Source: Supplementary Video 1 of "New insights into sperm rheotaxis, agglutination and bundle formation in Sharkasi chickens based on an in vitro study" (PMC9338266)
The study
The authors collect semen from Sharkasi (naked neck) roosters and film the living sperm in a microfluidic channel whose cross-section is meant to be somewhat close to that of the hen's sperm storage tubules, because sperm cannot easily be watched inside the opaque oviduct.

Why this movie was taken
It is cited, with Video 2, in the part on sperm velocity and swimming relative to flow. Semen was diluted 1:40 in Beltsville poultry extender and loaded into a channel 200 µm wide, 20 µm high and 3.6 cm long. Hydrostatic pressure drives the flow, kept on average at 33 ± 5 µm/s. Imaging is inverted phase contrast (40× objective), with no stain or fluorescent marker. The methods give 30 frames/s for 3 s clips, but the playback speed of this file is not stated. Single panel with black bands above and below; no clock or scale bar. The outlined arrow at lower left points right; it probably marks flow direction, but this is not explained.

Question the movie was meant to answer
How do the sperm move in a flowing fluid, and in which direction relative to the flow?

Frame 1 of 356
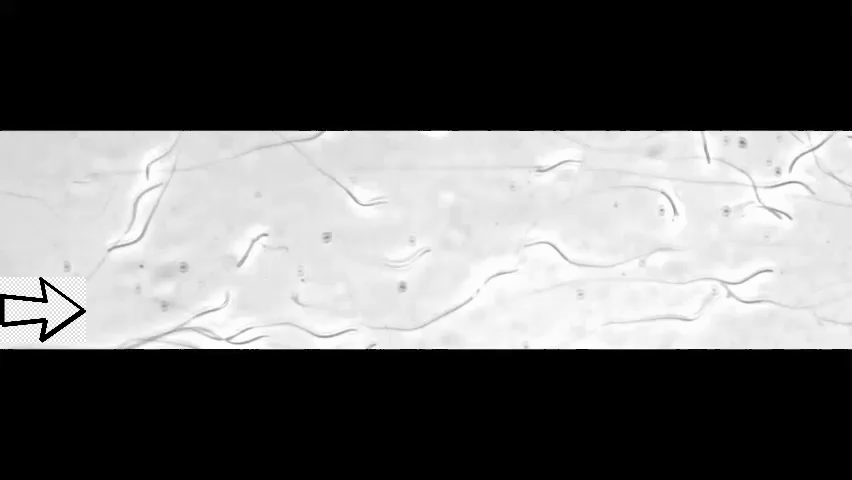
Rooster sperm are thread-like cells: a slim, slightly curved head tipped by the acrosome, a short mitochondrial midpiece, and a long flagellum. From other work, dynein motors slide the flagellum's microtubules to make travelling bends, and viscosity dominates, so a cell advances only while it beats. In the hen, sperm wait in storage tubules of the oviduct, where swimming against fluid flow is one proposed way of staying put. This channel tests that idea. In many species, shear near a surface swings the tail downstream and turns the head upstream, a largely passive rheotaxis; a weak or dead cell would simply drift.

Here many sperm share the channel, their denser, thicker front parts trailing flagella that fade where they thin or leave the focal plane. Several flagella hold wave-like curves, consistent with beating, though one frame cannot separate a live beat from a static bend. Orientation is still mixed: many cells lie roughly along the channel, some apparently with heads in the arrow's direction, while a group near the arrow lies steeply across it. Uniform upstream alignment is therefore not evident. The small round particles, probably debris or other cells, may serve as passive flow tracers, against which active swimming can be judged.

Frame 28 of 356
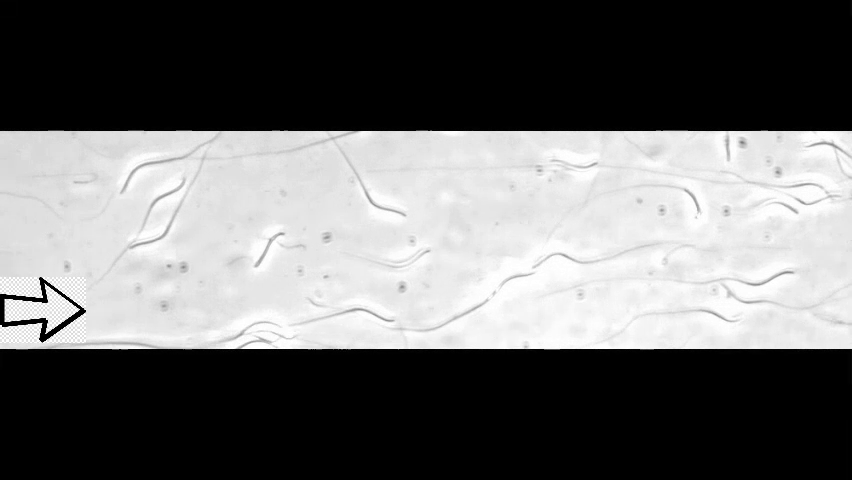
Flow is carrying many of these sperm, while a few use flagellar beating to resist it or to add to it. Several cells at different angles, including the sharply bent one left of centre, slide in the arrow's direction by similar amounts and barely change shape. The sperm trailing from the upper edge of the view also drifts with them, holding a single curve from about frame 3. That fits passive carriage of weak, resting, immotile or dead cells, and supports reading the arrow as flow.

Near the upper left, one sperm changes its curvature as its front end advances against the arrow, while the two cells just below it slip the other way; its swimming probably outpaces the local flow. In mid-channel, a sperm with its front end upstream swings that end up and down but gains or loses little ground. Toward the downstream end of the view, one beating sperm faces downstream and advances about twice as far as the drifters, and another faces upstream and keeps swinging its front. A cell near the lower edge beats at first, then holds an arch while it drifts.

Most of the larger round particles stay put, probably stuck to the channel surface, so they are fixed references rather than the flow tracers I suggested. Uniform upstream turning is still absent.

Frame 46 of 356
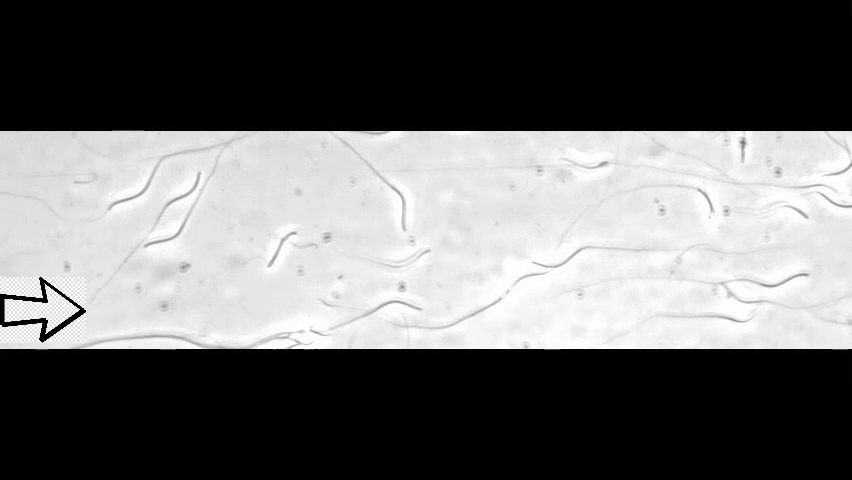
The sperm are now separating into swimmers, drifters and stuck cells, and one drifter starts to swim. The sperm trailing from the upper edge had held one curve while the flow carried it; from about frame 30 it swings its head repeatedly across the channel, so its flagellum switches from rest to beating within a few frames, with little net travel at first. It had been drifting, so release from a surface is an unlikely trigger.

A small particle drifts past a fixed round body near the arrow, an independent sign that flow runs the arrow's way. The lower S-shaped cell, the bent cell and several others move downstream with their shapes nearly unchanged, so they are passive cargo. The upper S-shaped cell drifts too, recurving its front far more slowly than a beat.

The upper-left sperm keeps bending. When a similar posture returns, its head lies upstream by roughly as much as its two neighbours have lost, so if all feel similar flow, its swimming speed is about twice the local drift. The mid-channel upstream-facing sperm still swings its head while holding station.

Beating does not guarantee upstream travel. The upstream-facing sperm toward the downstream end beats yet loses ground almost as fast as the drifters. One near the lower edge, facing downstream, changes shape and advances further than they do. One curved mid-channel cell stays put without changing shape, probably adhered.

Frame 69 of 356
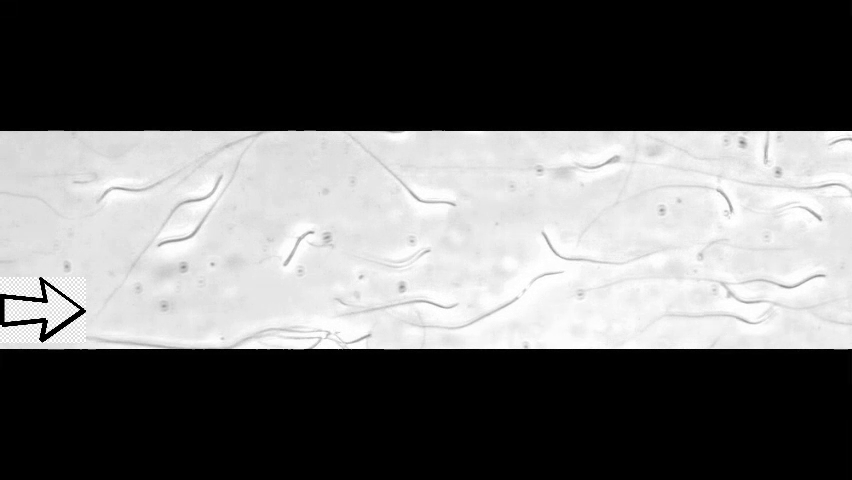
Flow now sets each sperm's fate mainly through which way it faces. The mid-channel upstream-facing sperm swings its head repeatedly and returns to almost the same posture and place about 15 frames later, while nearby drifters slip downstream. Its swimming therefore probably offsets the flow, although a tethered tail could look similar.

The upper-left sperm does better. Each time a posture returns, some 16 to 18 frames later, its head lies upstream by most of the distance the drifters have lost, so its swimming speed remains not far short of twice the local flow and it is unlikely to be tethered.

The sperm trailing from the upper edge turns its front downstream and outpaces the drifters as its bends change, so its beating now produces travel. The downstream-facing sperm near the lower edge does the same; both probably add propulsion to flow.

Passive cells do not all drift equally: the small particle and the upright cell at upper right move faster than the bent cell, probably because they lie farther from the channel surfaces.

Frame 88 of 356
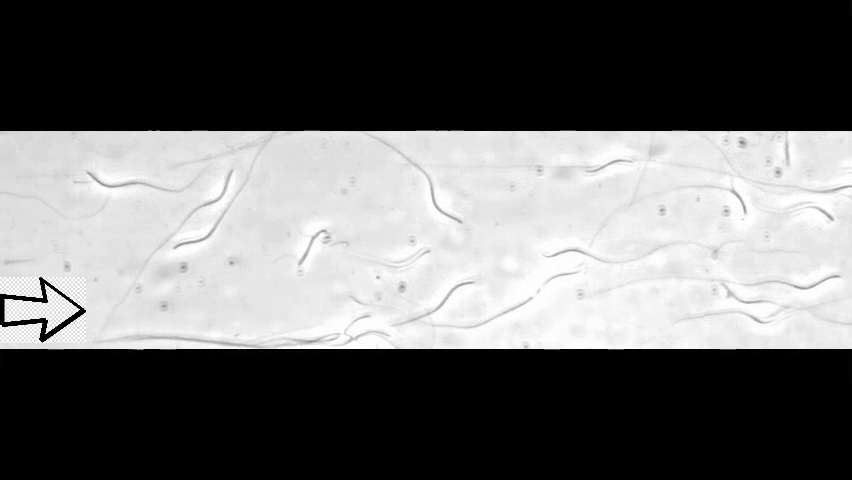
Upstream-facing sperm are spending their propulsion on resisting the flow, with unequal results. The mid-channel sperm returns to similar beat postures with its head almost unmoved along the channel, while the upper-left sperm, compared at matching postures, creeps upstream by roughly half the distance the drifters lose. Meanwhile the paired S-shaped cells and the bent cell are carried downstream with little change in shape. Repeated bending means dynein is still driving both flagella; a tethered tail remains possible only for the mid-channel cell.

Beating can also pause. The sperm trailing from the upper edge holds one curve for about ten frames and simply drifts, then swings its front across the channel again, ending with less downstream gain than the drifters because its head now points across the flow. The sperm near the lower edge likewise holds a curve to about frame 80, then bends its front; overall it advances at about drift speed. Behind it, overlapping cells whip their fronts rapidly, so they are alive, but crowding obscures their net travel.

The small tracer still outruns the bent cell, and the mid-channel curved cell remains fixed, consistent with adhesion.

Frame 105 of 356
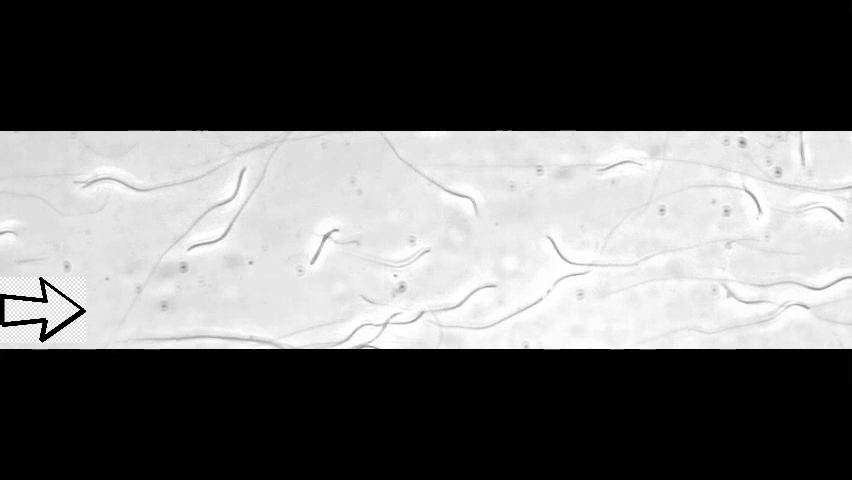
Swimming is splitting these sperm by direction: those facing upstream hold their place, while those facing downstream are carried on. The upper-left and mid-channel upstream-facing cells complete another swing with their heads almost unmoved along the channel, while the paired S-shaped cells and bent cell all slip downstream nearly equally, unchanged in shape.

The lead sperm near the lower edge of the view bends its front down and back up, regaining a similar posture about one and a half times as far downstream as the drifters moved, so its beating now adds more than in the last interval. Yet two small tracers drift almost as far, so faster fluid away from the surfaces could explain part of its gain. The sperm trailing from the upper edge only slightly outpaces the drifters.

Behind the lead cell, a crowded sperm lifts its beating front off the lower edge and advances, crossing a neighbour. Another front end enters from upstream. The mid-channel curved cell stays fixed as a particle passes nearby, supporting adhesion.

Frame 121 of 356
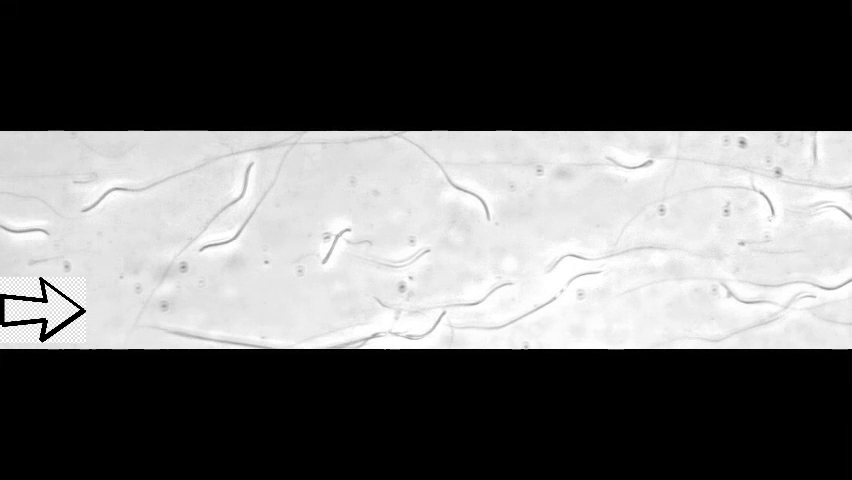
Beating now separates swimmers from cargo more clearly. The sperm entering from upstream, whose front appeared in the last note, swings it through large bends and ends nearly three times as far downstream as the shape-preserving S-shaped pair and bent cell have drifted. It also outruns two small tracers, so flow alone is an unlikely explanation: this downstream-facing cell is probably adding dynein-driven propulsion to the current.

The upper-left and mid-channel upstream-facing sperm still hold their ground along the channel, yet both heads finish closer to the lower edge of the view. Beating can thus reorient or shift them sideways while giving no upstream gain.

The sperm trailing from the upper edge swings its front and regains a similar posture having moved only about as far as the drifters, so active bending again gives it no clear advantage. The lead sperm near the lower edge gains modestly on them. Behind it, crowded fronts keep whipping and crossing, with one apparently advancing quickly, although overlap makes its identity uncertain.

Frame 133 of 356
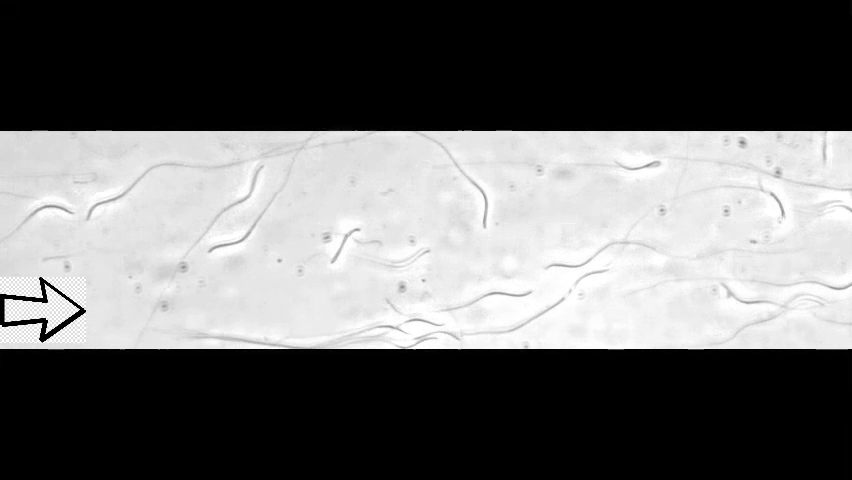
The entering, downstream-facing sperm is still adding propulsion to the current. It whips its front up and then back down, and its tip gains about two and a half times the drift of the S-shaped pair and the bent cell. It also outpaces a small tracer, so dynein-driven thrust remains the better explanation. Its swing brings it nearly head to head with the upper-left upstream-facing sperm. That cell regains a similar posture in nearly the same place after about eight frames, then slips slightly downstream, less than the drifters do. The mid-channel upstream-facing sperm also swings fully and holds its ground.

Facing downstream does not by itself bring speed. The sperm trailing from the upper edge swings its front but gains less than the drifters, so much of its beating probably goes into sideways motion. The beating cell near the lower edge gains only modestly on them. Behind it, crowded fronts whip and cross repeatedly with little clear advance, perhaps hindered by their neighbours, so the quick advance I suggested there is not supported.

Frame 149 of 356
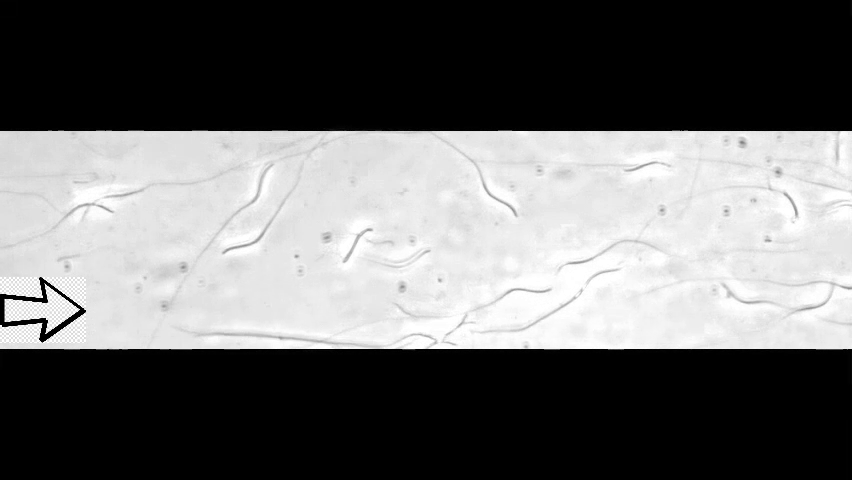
Two sperm driven in opposite directions now meet head-on, and neither is stopped. The entering downstream-facing cell touches fronts with the upper-left upstream-facing cell, then both keep bending and their fronts cross. The downstream-facing head ends nearly three times as far along as the S-shaped pair drift and well ahead of a small tracer. The upstream-facing head returns to a similar downward bend slightly upstream of its start, so the slip in my last note was temporary. They may be sliding past at different depths, since contact cannot be judged in projection.

The mid-channel upstream-facing sperm keeps swinging near its place but finishes slightly downstream; one beat phase cannot show whether it is losing ground. The sperm from the upper edge swings its tip quickly downstream, but its flagellum moves only slightly further than the drifters, so much of that gain is head swing. At the lower edge, crowded flagella close into a denser line while their fronts keep crossing, perhaps aligned by their neighbours.

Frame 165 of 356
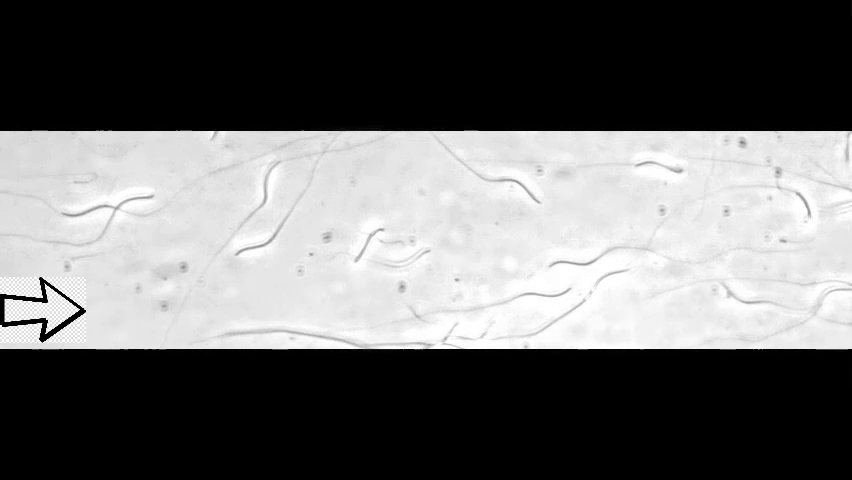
The two sperm that met head-on have slid past each other, and each makes headway in its own direction. Their fronts cross, briefly run along the same curve and then cross again further back, while both keep bending. The downstream-facing tip ends about three times as far along as the S-shaped pair and bent cell have drifted. The upstream-facing head stays near its place at first, then moves against the flow by at least the distance the drifters lose. Part of that is its front straightening, but if the gain lasts, its swimming speed clearly exceeds the local flow. This further weakens the tethered-tail idea for this cell; slower local flow or a hydrodynamic effect of its neighbour is possible.

The mid-channel upstream-facing sperm regains its earlier place, so its apparent slip was probably beat phase. The sperm from the upper edge swings its front downstream nearly twice the drift distance, while the lead cell near the lower edge gains only modestly on the drifters. Behind it, crowded fronts still whip and cross without clear progress.

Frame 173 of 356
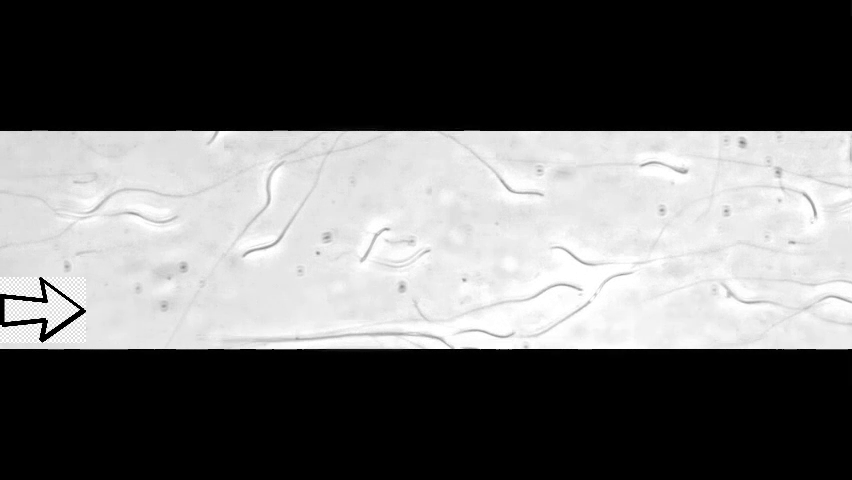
The two passing sperm are pulling apart, still driven in opposite directions. Their bodies briefly follow one curve, then bow apart until only the downstream-facing cell's trailing flagellum crosses the other's front. Because they face opposite ways, their bending waves should run in opposite directions, so this matching shape is probably momentary overlap rather than lasting synchrony. The downstream-facing tip again gains about three times the S-shaped cells' drift. The upstream-facing head seems to end slightly further upstream, which favours real headway, but its fast swing blurs it, so the gain is tentative.

The mid-channel upstream-facing sperm sweeps its head down to overlap the lead sperm near the lower edge, then up again, without losing ground. That lead sperm's tip moves about one and a half times as far as the drifters. The sperm from the upper edge only flattens its front along the channel; its tip gains less than drift. A further beating sperm now dips its front tip into view at the upper edge, near the S-shaped pair. In the lower crowd, one front now extends clearly ahead, though I cannot trace which cell it belongs to.

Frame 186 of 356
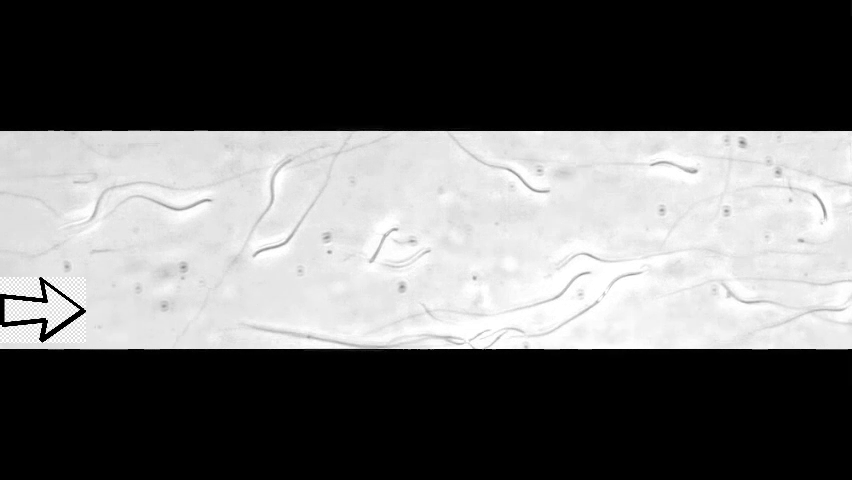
The downstream-facing sperm is now clearly swimming with the current, while the cell it passed only holds its place. Its front flicks up and settles back into nearly the same curve, with its tip advanced more than three times as far as the S-shaped pair, bent cell and small tracer drifted. Because the posture matches, this is real travel rather than head swing. Its front crosses the other cell's flagellum and comes free on the far side, so the two slide by without tangling.

The upstream-facing sperm keeps bending, but its head ends near its start or slightly downstream, so it makes no further headway here. The mid-channel upstream-facing cell also holds station.

The sperm from the upper edge swings its front toward mid-channel and back, gaining less than drift, and the lead cell near the lower edge only about matches drift. Fronts in the lower crowd keep flicking and crossing without clear advance, while a thick end on its upstream side tilts away from the edge, perhaps another sperm's front.

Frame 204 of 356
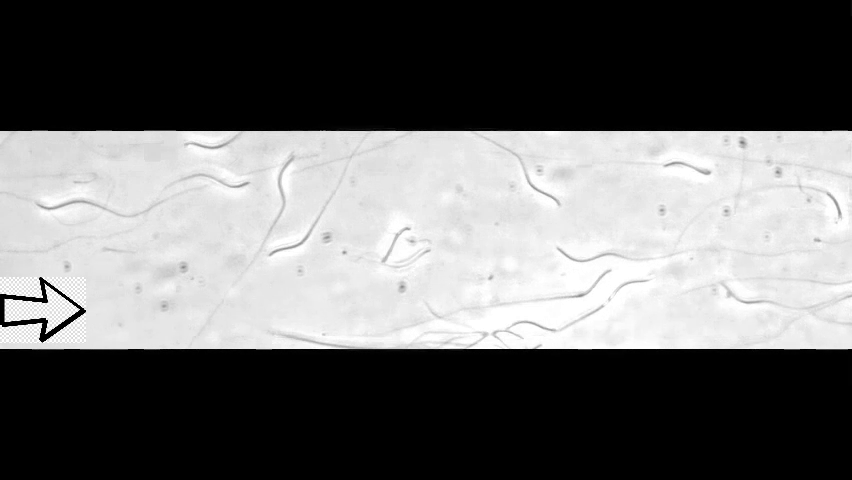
The pair that met head-on has now separated, and the upstream-facing sperm is making headway against the current. Its head shifts upstream through successive swings and ends further against the flow than the S-shaped cells drifted with it. Straightening of its front contributes, but gain across several beat phases favours a swimming speed above the local flow and argues against a tethered tail. Moving clear of its partner may have helped.

The downstream-facing sperm flicks its front steeply up, then returns to a similar curve, its tip having gained about twice the drift. The mid-channel upstream-facing sperm swings but still holds station, and the front of the sperm trailing from the upper edge gains less than the drifters.

The beating sperm that had been dipping its tip in from beyond the upper edge now brings its whole front into view. The channel is 200 µm wide and these long flagella run straight off both borders, so the view probably covers only part of its width, with no channel wall in sight.

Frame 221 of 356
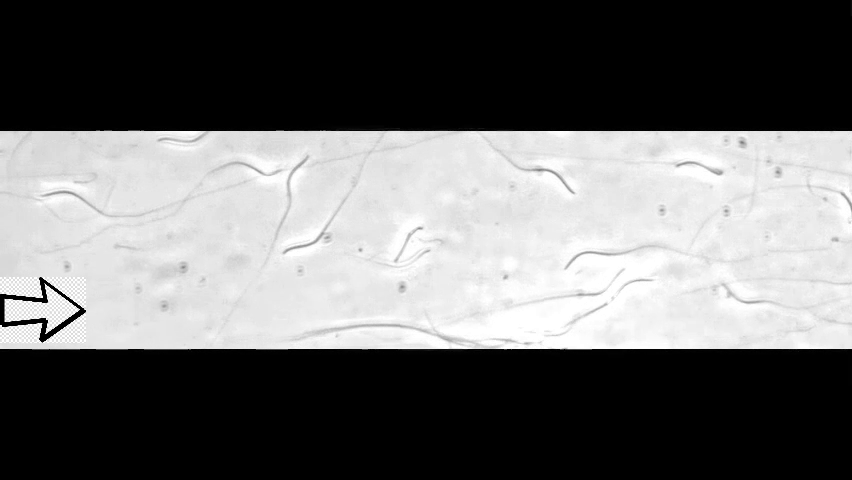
One flagellum stops while others keep beating. The lead downstream-facing sperm near the lower edge flicks its front up and then holds that bend from about frame 206, drifting at the speed of the passive cells as its front slowly fades out of focus. It slides past a stuck particle without catching on it, so its beat has probably paused; energy loss or mechanical contact cannot be told apart.

Dynein-driven beating continues to carry the other downstream-facing sperm ahead of the current. Its front straightens, whips steeply up and settles back into nearly the same curve, more than twice as far along as the drifters moved.

The upstream-facing sperm it passed edges forward, then falls back to near its start or slightly downstream, so it only holds station here. The mid-channel upstream-facing cell sweeps its head through a beat and ends slightly downstream, in a different posture.

The beating sperm at the upper edge probably faces upstream too: its front tip swings back, then ends against the current by about twice the drift distance, though with most of its body hidden that gain is tentative. The upper S-shaped cell, which leaned about 45° to the channel around frame 100, now stands near 70°, while its lower partner keeps its angle: drifting cells can turn slowly.

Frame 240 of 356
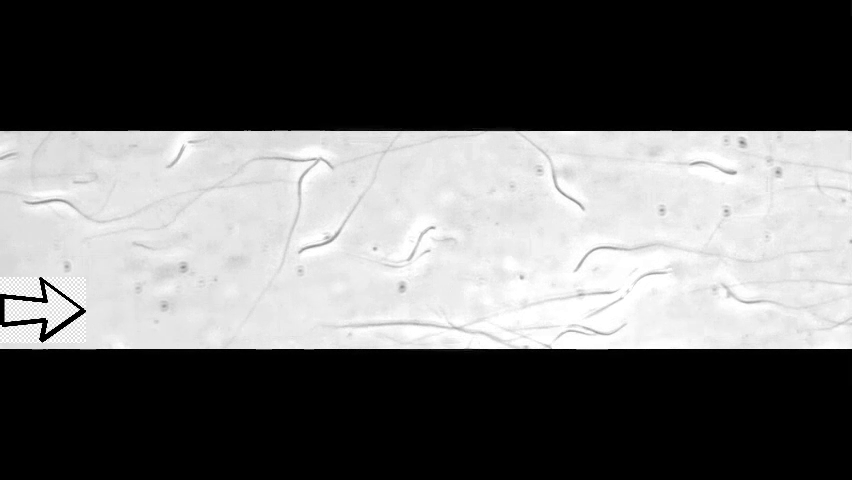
The downstream-facing sperm now overtakes passive cargo. Its front whips up beside the end of the upper S-shaped cell, then sweeps down across it, and the tip ends more than three times as far along as the S-shaped pair drifted. Between two similar arched postures the gain is still about three times the drift, so this is steady swimming rather than head swing. The S-shaped cell keeps its shape, so the beating sperm probably slides past without gripping it.

The upstream-facing sperm swings through a beat and ends upstream by about the distance the drifters lose, though a flatter front explains some of this. The mid-channel upstream-facing sperm regains nearly the same posture slightly downstream, so it is probably losing ground slowly. The upper-edge sperm swings its front back into view. Its tip lies downstream of where this interval began, but in the same steep hook it showed about 38 frames earlier it is now upstream by nearly the distance the drifters lost, so its headway is real.

From the lower crowd, one beating front pulls clear and runs downstream several times faster than drift, partly through head swing and probably also by swimming with the flow.

